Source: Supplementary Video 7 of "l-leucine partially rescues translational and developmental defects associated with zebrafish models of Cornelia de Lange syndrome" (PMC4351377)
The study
The authors inject 1- to 2-cell zebrafish embryos with morpholinos that lower the cohesin proteins Rad21 or Smc3, or the cohesin loader Nipbla/b, or with a random control morpholino. They raise the embryos in L-leucine or in inactive D-leucine (each with 1 mM L-glutamine), and compare development and protein synthesis.

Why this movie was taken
It appears to belong to the set of videos used to look at the heartbeat of living embryos. It is a single brightfield colour view through a stereoscope, with no fluorescent marker or stain mentioned; light and dark are the embryo's own contrast. The file has 330 frames. It has no specific caption and no label, clock or scale bar in the frames shown, so which morpholino and which leucine this embryo received, its age, the frame interval and the scale are not known.

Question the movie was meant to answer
Does the heart beat in this embryo, how fast and how regularly, and what does the region around it look like?

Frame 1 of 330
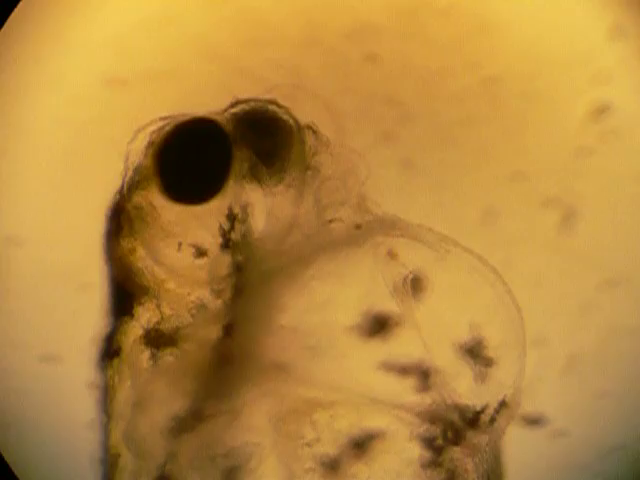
The zebrafish heart normally loops into two compact chambers beneath the head: blood enters the atrium from the yolk side, passes to the ventricle and leaves through the outflow tract toward the gill arches. Pacemaker cells at the venous end start each wave of contraction, and a thin film of pericardial fluid lets the chambers slide. The movie asks whether that pump works here, in an embryo whose cohesin or loader level and leucine form are not known to us.

This embryo is badly swollen with fluid. The pericardial sac balloons out between jaw and yolk, its thin wall bowed outward and its interior clear, which is pericardial oedema. Across that space runs a fine strand from near the throat toward the yolk, with a small thickening and a reddish spot at its upper part. It is probably a stretched, unlooped "string" heart, with the spot perhaps a few blood cells, but motion must confirm this. Such oedema commonly accompanies weak pumping or failed fluid balance, and a swollen sac can itself stretch the heart.

Retinal pigment is dense and branched melanophores lie over the head, sac and yolk, so pigment cells have differentiated, probably beyond two days. One still frame cannot show a beat.

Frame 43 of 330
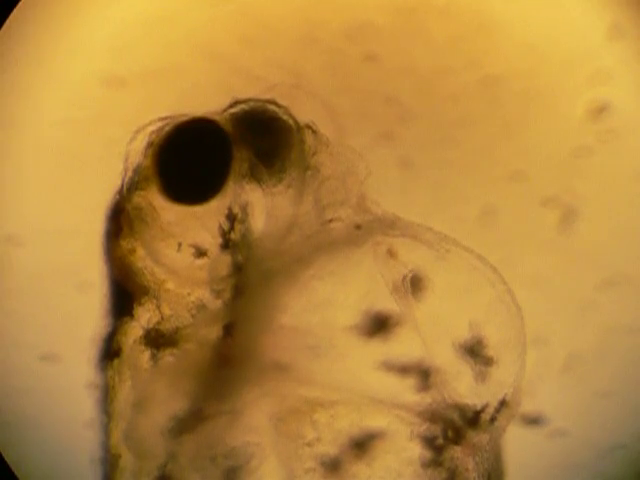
The heart tube is beating from the start: it shortens and re-lengthens twice in this interval, being shortest near frames 8 and 28. Each time its upper part, beside the sac-wall melanophore, gathers from a slanted, open funnel into a compact, creased form, and the reddish spot near the throat drops toward the yolk by about an eighth of the eye's width, looks fuller, and then returns. The eye and melanophores do not follow, so this is local motion, most probably cardiomyocytes shortening a stretched tube that its attachments then draw out again.

The stroke is uneven in time. The wall shortens within three or four frame steps and takes about ten to lengthen again. The thin lower strand is not inert: it becomes faintly narrower and darker a couple of steps before the upper part is shortest, which could be a contraction wave arriving from the venous end or simply a tug on a taut strand.

The two shortenings lie 20 steps apart, but two beats do not make a rhythm. The spot returns to where it began, so if it is blood, those cells are rocking rather than being carried forward. The swollen sac keeps its shape.

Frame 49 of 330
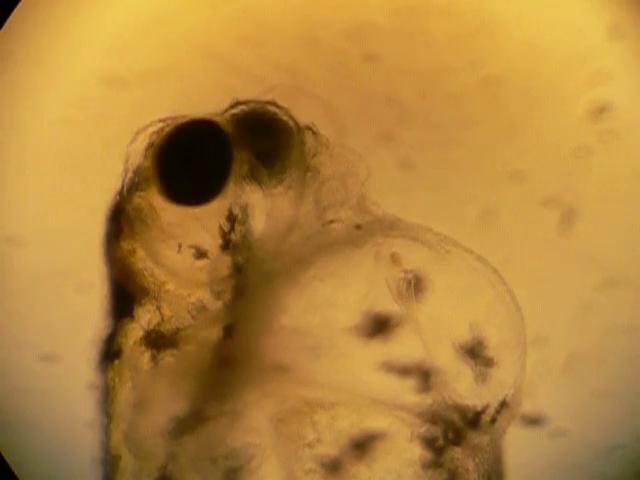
The heart tube contracts for the third time, about 19 frame steps after the last, so this is a repeating beat. From frame 43 to 45 the upper part, near the throat, changes from a long, slender pair of edges into a shorter, broader, creased funnel. It is shortest at 46 to 47, and by 49 it has just begun to let go. The head and the sac-wall melanophores stay put, including the one overlying the tube, so the embryo has not simply shifted. A shortening completed in three or four steps, then a brief hold, fits cardiomyocytes contracting together and starting to relax.

The reddish spot drops toward the yolk with the wall and then edges back, as in the two earlier beats. If it is blood, it is probably being carried with the wall, since flow out of the heart would take it on toward the throat. The lower strand again narrows and darkens faintly as the upper part starts to shorten. The intervals so far, 20 and 19 steps, look regular, but the frame interval needed for a rate is unknown.

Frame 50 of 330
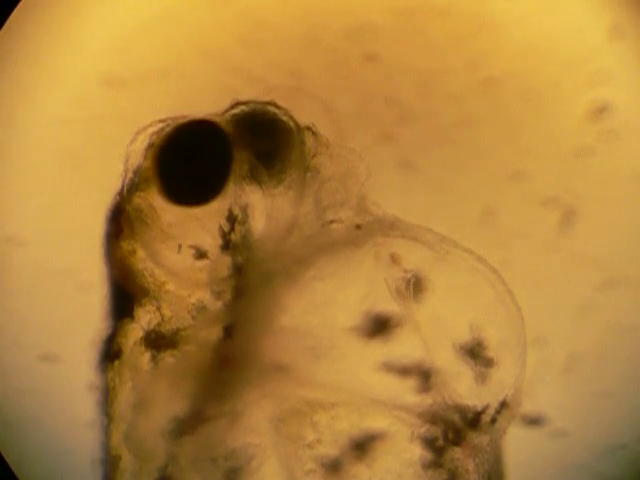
The heart tube makes no new stroke in this single-frame step; it is in early relaxation, three steps after it was shortest. The upper part near the throat is still a short, creased funnel, while the link between it and the reddish spot is slightly more drawn out. The spot has already recovered a little of its drop and now pauses, so the cardiomyocytes have probably released some tension while the wall is not yet re-stretched. Fine texture also shifts in the motionless tissue behind the eye, so this one step alone would not establish movement of the wall.

The hold belongs to a beating cycle and is not arrest. The spot's small return only undoes its own drop, so there is no evidence of forward blood flow. The lower strand, swollen sac and melanophores are unchanged, and the beat interval so far remains about 19 to 20 frame steps.

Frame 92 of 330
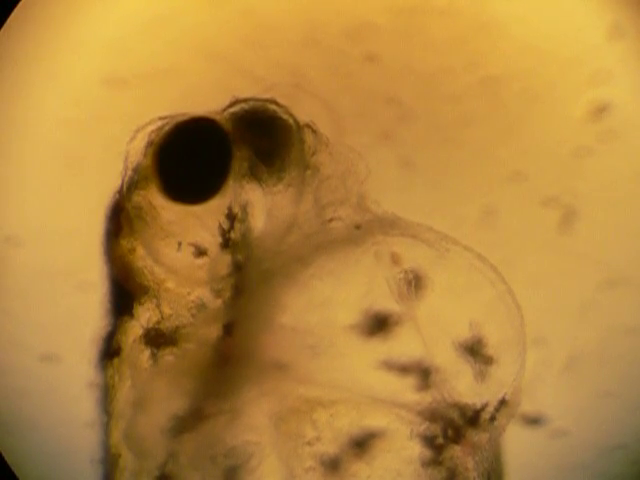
The heart tube goes through a full relaxation and two more contractions, shortest near frames 68 and 91, so the beat is sustained. Between them the upper part draws out into a slanted, open funnel with a long link to the reddish spot, around frames 58 and 80. At frame 92 it is just past its shortest, compact and upright beneath the spot with finely creased walls. The cardiomyocytes are probably contracting by a similar amount each time, because the spot drops a similar distance and returns to nearly the same place.

The intervals are now 20, 19, 21 and 23 frame steps, which is fairly regular with a slight slowing. A beat hidden between these is unlikely, because every frame here fits one smooth cycle.

The lower strand narrows and darkens faintly before each shortening, the yolk end as early as any part, so activity may be travelling from the venous end toward the throat. The reddish spot never leaves the upper end, so the contractions are still not visibly moving blood on. The head shifts very slightly as a unit and the swollen sac keeps its shape.

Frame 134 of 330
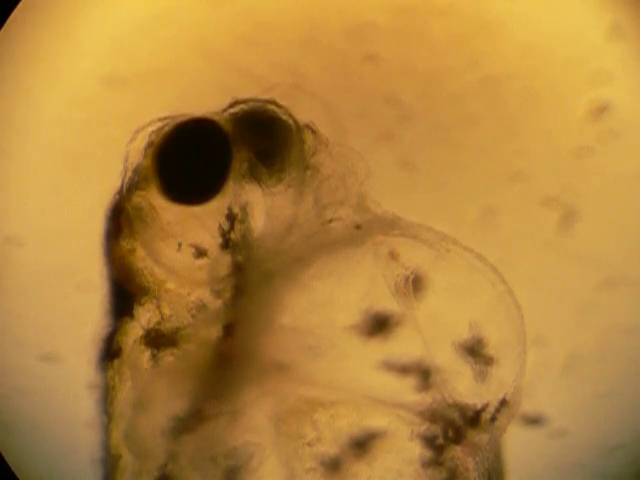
The heart tube completes another whole cycle: it relaxes from the compact shape of frame 92, is fully drawn out by about 102, contracts to its shortest near 115, and is long again by about 126. The reddish spot moves throatward and shrinks as the tube lengthens, drops and looks fuller with the contraction, then returns throatward. By 134 the spot is edging back toward the yolk, a slow creep that precedes the fast shortening and may reflect filling or a gradual rise in wall tension. The head, eyes and sac-wall melanophores stay put, so neither drift nor one-off recoil explains this.

Relaxation has two stages. A partial release follows the contraction within about three steps, a brief pause comes next, and then the wall draws out the rest of the way. The first stage is probably loss of active tension in the cardiomyocytes and the second re-stretching by the attachments.

This beat comes 24 steps after the last, within the earlier spread. If the spot is blood, each throatward shift is reversed without net flow. The lower strand again narrows faintly before the shortening, and the sac stays swollen, so the muscle is active but its pumping is probably poor.

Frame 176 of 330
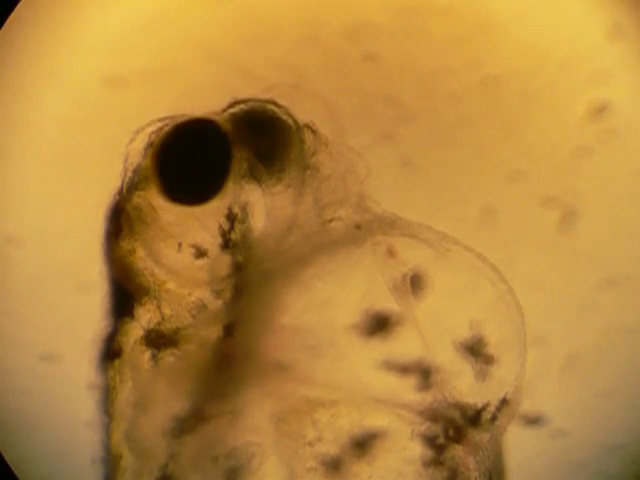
The heart tube beats twice more, shortest near frames 139 and 161, with full re-lengthening around 150 and 173. Each time the reddish spot near the throat drops toward the yolk and looks fuller, then returns throatward and shrinks. By frame 176 the tube's upper part has lost much of its folding and runs as a longer, smoother pair of edges, with the spot just starting its slow creep back toward the yolk. Cardiomyocytes there are probably relaxed, with tension from the attachments holding the wall at length. The head and sac-wall melanophores hold their positions, so whole-body movement does not explain this.

The intervals, 24 and 22 frame steps, keep the rhythm fairly regular, with no pause or skipped beat. The spot again reverses without leaving the tube, so if it is blood, there is still no visible net flow. The lower strand becomes faintly narrower and darker one to three steps before each shortening, so it takes part in the beat, either by contracting weakly or by being pulled taut.

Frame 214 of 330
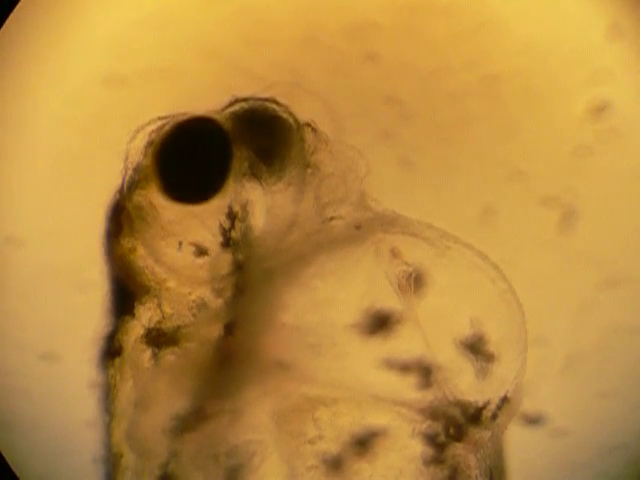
The heart tube contracts twice, shortest near frames 185 and 207, so the muscle is still beating rather than running down. From its stretched state its upper part gathers into a short, creased form, returns to a slender, slanted pair of edges by about 196, and shortens again. At frame 214 it is already seven steps past its shortest and re-lengthening, with some creases still bunched over the sac-wall melanophore. The reddish spot follows, sitting closer to the yolk and looking fuller whenever the tube is short. This pairing suggests that contracting cardiomyocytes pull the throat end down, and tension in the attachments draws it back as they relax.

The two shortenings look alike and follow at intervals of 24 and 22 frame steps, matching the earlier beats in timing and size. The lower strand again narrows faintly just before each one, which suits an order of activity from the venous end toward the throat, as in a normal heart, though a passive tug is not excluded. If the spot is blood, it is still rocking with the wall without visible net flow, and the sac remains swollen, consistent with active muscle but poor pumping.

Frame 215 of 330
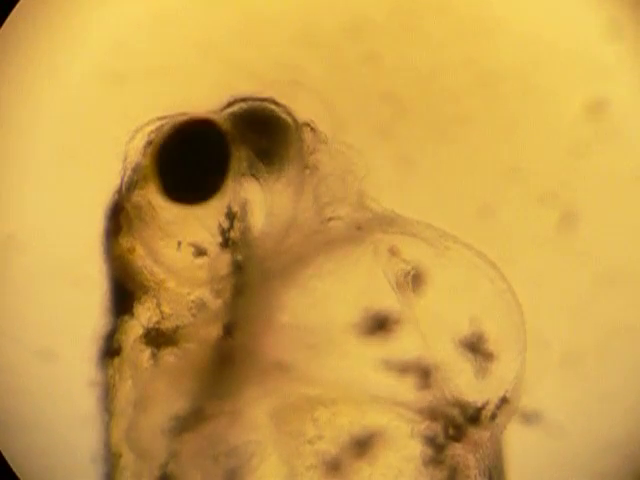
The heart tube is re-lengthening, eight frame steps after it was shortest. The upper part, still a little creased a frame ago, is now a more open, slanted pair of edges, and the reddish spot sits closer to the throat and looks smaller. This is where the second, larger stage of lengthening fell in earlier cycles, when relaxed cardiomyocytes probably let the attachments pull the tube out again.

The whole field brightens abruptly in the same frame and the sac wall blurs, as if the microscope were being readjusted, so the wall's smoother look should not be read as extra relaxation. The spot's shift continues the earlier trend, and the beat runs on in its usual order, so there is no sign of a break in the recording.

The head, melanophores and swollen sac wall keep their positions. The spot is only returning from its drop, so this is again no evidence of net blood flow.

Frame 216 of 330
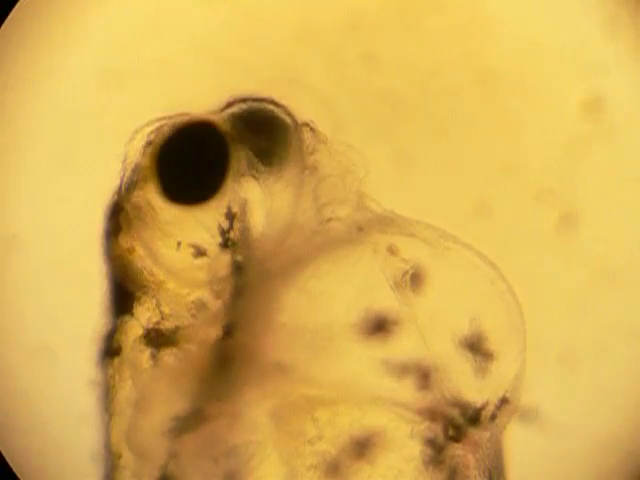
The heart tube makes no new stroke in this single step and goes on lengthening. Its upper part stays in the open, slanted state of the last frame, and the reddish spot sits slightly closer to the throat, continuing its return. This fits relaxed cardiomyocytes and a wall being drawn out by its attachments, nine frame steps after the tube was shortest. If the spot is blood, it is still only travelling back with the wall.

The brightness of the whole field is still rising and the sac wall is blurrier, so the adjustment of light and focus is not confined to one frame, and the tube's fine creases cannot be judged here. The tissue behind the eye, the jaw region and the melanophores hold their places, so the embryo itself is not twitching. The sac stays swollen.

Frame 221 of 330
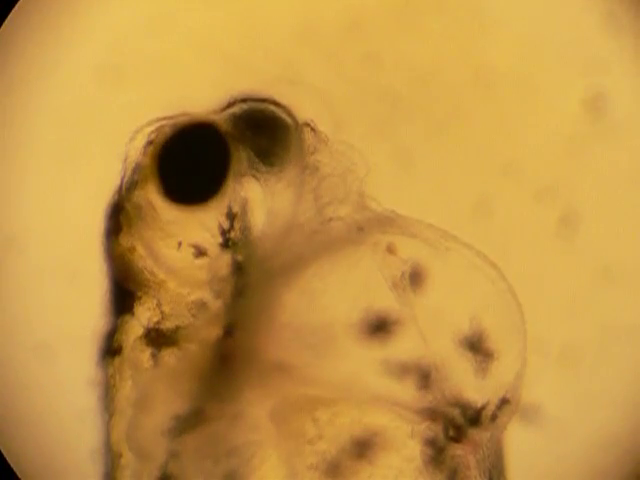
The heart tube finishes lengthening, with no new contraction. Its upper part goes from slightly creased edges beside the sac-wall melanophore to a longer, straighter slanted pair. The reddish spot creeps a little further throatward until about frame 219, looking smaller and more compact, and then stops. Relaxed cardiomyocytes have probably let the attachments draw the wall out as far as they will, and the tube is at its longest about 12 frame steps after it was shortest, as in earlier cycles.

The light and focus are still changing, with the field now dimming again, so the softer wall is partly optical. The spot's position is not affected by that and gives the phase.

If the spot is blood, it is still moving with the wall. The lower strand and swollen sac are unchanged, and the interval between beats, 19 to 24 frame steps so far, means the next contraction is not yet due.

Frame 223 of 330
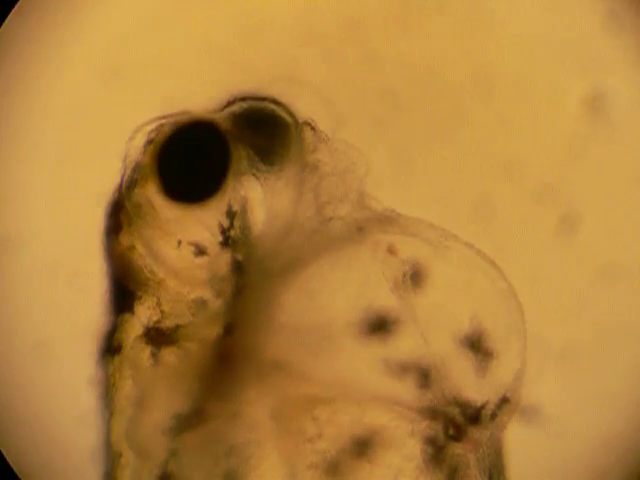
The heart tube stays in its lengthened state, with no new contraction. Its upper part remains a long, slanted pair of edges beside the sac-wall melanophore, and the small reddish spot has stopped moving throatward and begins a slight creep toward the yolk. The same slow turn came before earlier contractions. The wall has probably reached the length its attachments allow, and it may now be filling or gaining tension.

The tube was last shortest near frame 207, so 16 frame steps have passed. That is well inside its usual interval of 19 to 24 and is not a pause.

The whole field dims further, which accounts for the darker head; the eye, jaw tissue and melanophores hold still. The lower strand and swollen sac are unchanged, and there is still no sign of net blood flow.

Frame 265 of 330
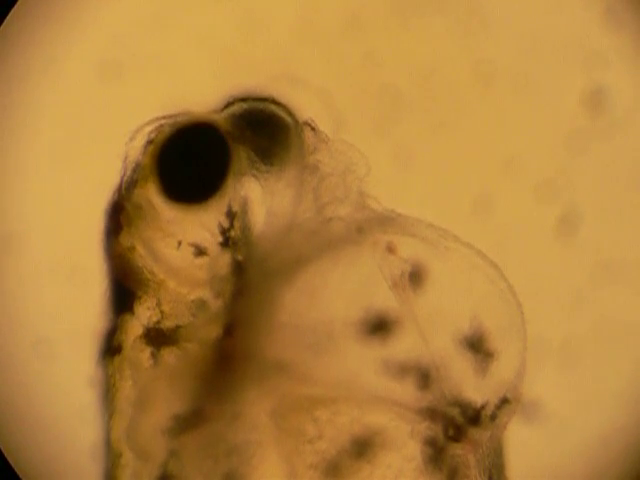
The heart tube contracts twice more, shortest near frames 230 and 252, and is fully drawn out around 241 and again at 265. Each time its upper part gathers into a compact, creased form beside the sac-wall melanophore and then reopens into a long, slanted funnel. The reddish spot follows, closer to the yolk when the tube is short and back throatward as it lengthens. The head and melanophores hold their positions, so cardiomyocytes are probably driving this.

These beats come at 23 and 22 frame steps, the same spacing as before, so the contraction was never interrupted. The stroke is also unchanged in size, which suggests that the muscle is not tiring and that the tension re-stretching the tube is steady.

The lower strand is a straight line to the yolk, probably taut, and narrows faintly just before each shortening. If the spot is blood, it again only rocks with the wall, and the sac stays swollen: the muscle is active, with no evidence of effective pumping.

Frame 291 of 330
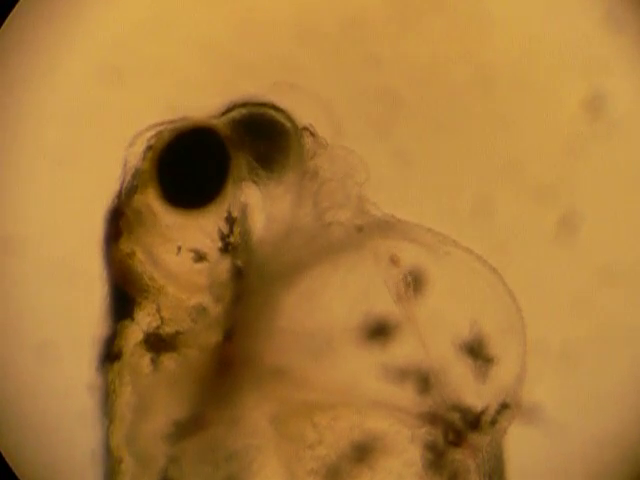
The heart tube completes another beat and starts the next. Its upper part is open at first, bunches beside the sac-wall melanophore by about frame 275, then draws out, with the reddish spot farthest throatward near 288. By frame 291 it is nearly compact again and the spot has dropped sharply toward the yolk. The head and melanophores also drift slightly that way over the interval, but the spot moves about three times as far.

The fast shortening takes three or four frame steps and the re-lengthening about ten to twelve, which suits active cardiomyocyte contraction followed by a partial release and then slower stretching from the attachments.

This contraction comes 23 frame steps after the one near 252, so the rhythm is fairly regular, with a mean of about 22 steps over the beats so far. If playback were 30 frames per second in real time, that would be roughly 80 beats per minute, well below the 137 at two days and 171 at three days measured in normal embryos (PMC13262856), but the interval is unknown.

The spot still only rocks, so there is no visible net flow.

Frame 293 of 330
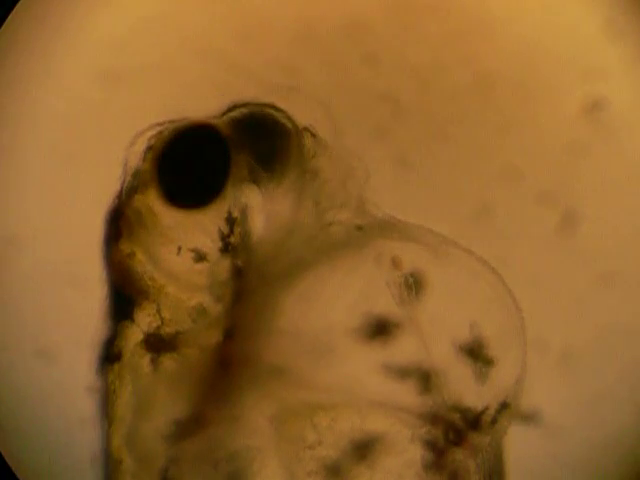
The heart tube is finishing the contraction it had begun by frame 291 and reaches its shortest at about 293. Its upper part gathers further into creased folds over the sac-wall melanophore, and the reddish spot, now fuller and slightly elongated, settles still closer to the yolk. The head and melanophores hold nearly still, so this is local motion, and the cardiomyocytes are probably at or near full shortening.

This contraction comes only 18 frame steps after the one near 275, the shortest gap so far against a usual 19 to 24. Most of the time saved is in the slow yolkward creep before shortening. It could be an early beat, but the light and focus are being changed here, and a few lost frames would look the same.

The field dims and the creases look sharper as the sac wall comes into focus, so their crispness should not be read as a stronger contraction. The spot shows no throatward flow, and the sac stays swollen.

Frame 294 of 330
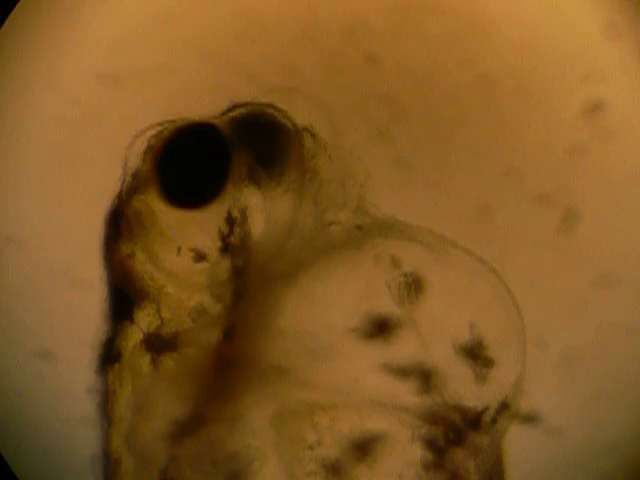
The heart tube is at or just past its shortest, with its upper part gathered in creased folds over the sac-wall melanophore, so the cardiomyocytes are probably at the end of contraction or only just starting to let go. The folds look slightly more open toward the throat side, and the reddish spot appears a little narrower and a touch closer to the throat. That would suit the first moment of relaxation, before the attachments draw the wall out. However, the sac wall, its melanophores and the debris all sharpen at once as the focus changes, so I would not date the turn from this frame alone.

The eye and the melanophores of the head and sac keep their positions, so there is no body twitch. The spot shows no net flow, and the sac remains swollen.

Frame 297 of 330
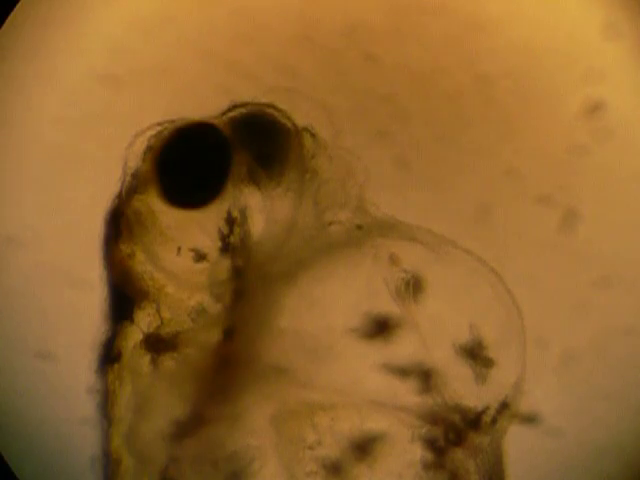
The heart tube has begun to relax, which settles the turn I could not date in the last note. The reddish spot moves back toward the throat between frames 294 and 295, recovering a little under half of its drop, and then holds nearly still to 297. The upper part opens only slightly, its creased folds still gathered over the sac-wall melanophore. The eye and head melanophores hold still while the field brightens, so the light change may alter how clear the folds look but does not explain the spot's shift.

This matches the first stage of relaxation in earlier beats: cardiomyocytes probably lose much of their tension within two or three frame steps of being shortest, and the wall then pauses before it is drawn out further.

If the spot is blood, its small shift again follows the wall, with no visible net flow, and the sac remains swollen.

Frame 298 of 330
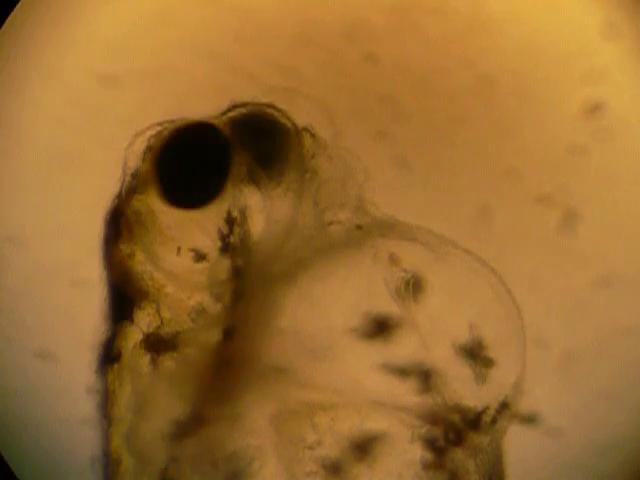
The heart tube makes no new stroke in this single step and is pausing partway through relaxation. The reddish spot keeps its partly recovered position, perhaps a touch nearer the throat, and the upper part is still a rounded, creased funnel over the sac-wall melanophore. A hold at this point, five frame steps after the tube was shortest, also occurred in earlier beats. The cardiomyocytes have probably released part of their tension, and the attachments have not yet drawn the wall out the rest of the way.

Fine texture changes just as much in the motionless tissue behind the eye, so small differences in the edges of the wall should not be read as renewed shortening.

The eye, melanophores and swollen sac hold still. If the spot is blood, there is still no visible net flow.

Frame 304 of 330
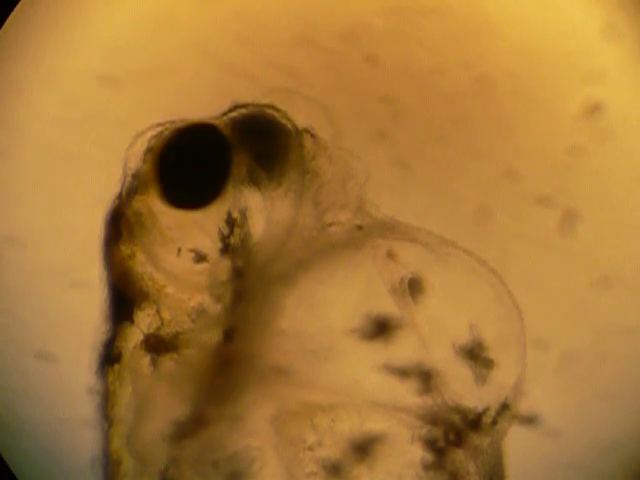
The heart tube draws out the rest of the way, with no new contraction. The reddish spot holds to about frame 300, then moves throatward through 303 and becomes smaller, while the eye shifts very slightly the other way, so head drift does not explain it. Over the same steps the upper part loses its rounded, creased form over the sac-wall melanophore and becomes a longer, slanted pair of edges. This is the second stage of relaxation, after the quick partial release and the pause: with the cardiomyocytes slack, the attachments are probably re-stretching the wall.

Eleven frame steps have passed since the tube was shortest near 293 without another beat, as expected with a usual interval of about 22. If the spot is blood, it is again moving with the wall. The sac remains swollen.

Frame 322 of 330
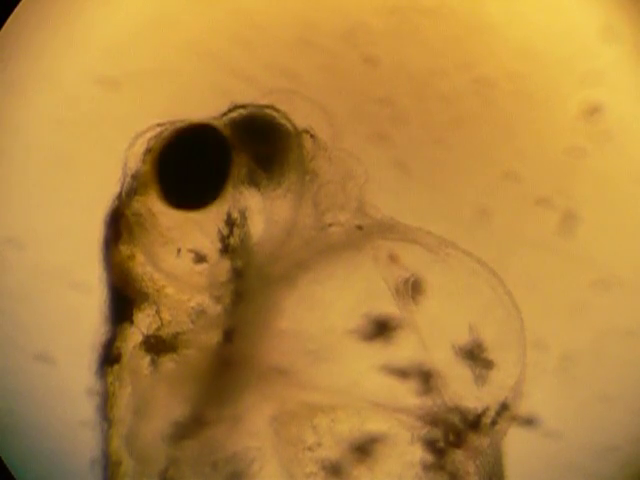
The heart tube contracts once more and then begins to relax. The reddish spot is farthest throatward near frames 305 to 307, creeps toward the yolk to about 311, then drops quickly and looks fuller by 313, with creased folds gathered beneath it over the sac-wall melanophore. The tube is shortest at about 313 to 316, partly releases by 318, and lengthens further by 322. The eye and head melanophores stay put, so the cardiomyocytes, rather than drift, are probably pulling the throat end down.

This shortening comes about 22 frame steps after the one near 293, back at the usual spacing, so the single short gap before it did not start a faster rhythm. At 30 frames per second in real time the mean would be about 80 beats per minute, but the true interval is unknown.

If the spot is blood, it again drops and returns without visible net flow. The lower strand narrows faintly before the shortening, as in earlier beats, and the sac stays swollen: the muscle beats, but nothing here shows effective pumping.

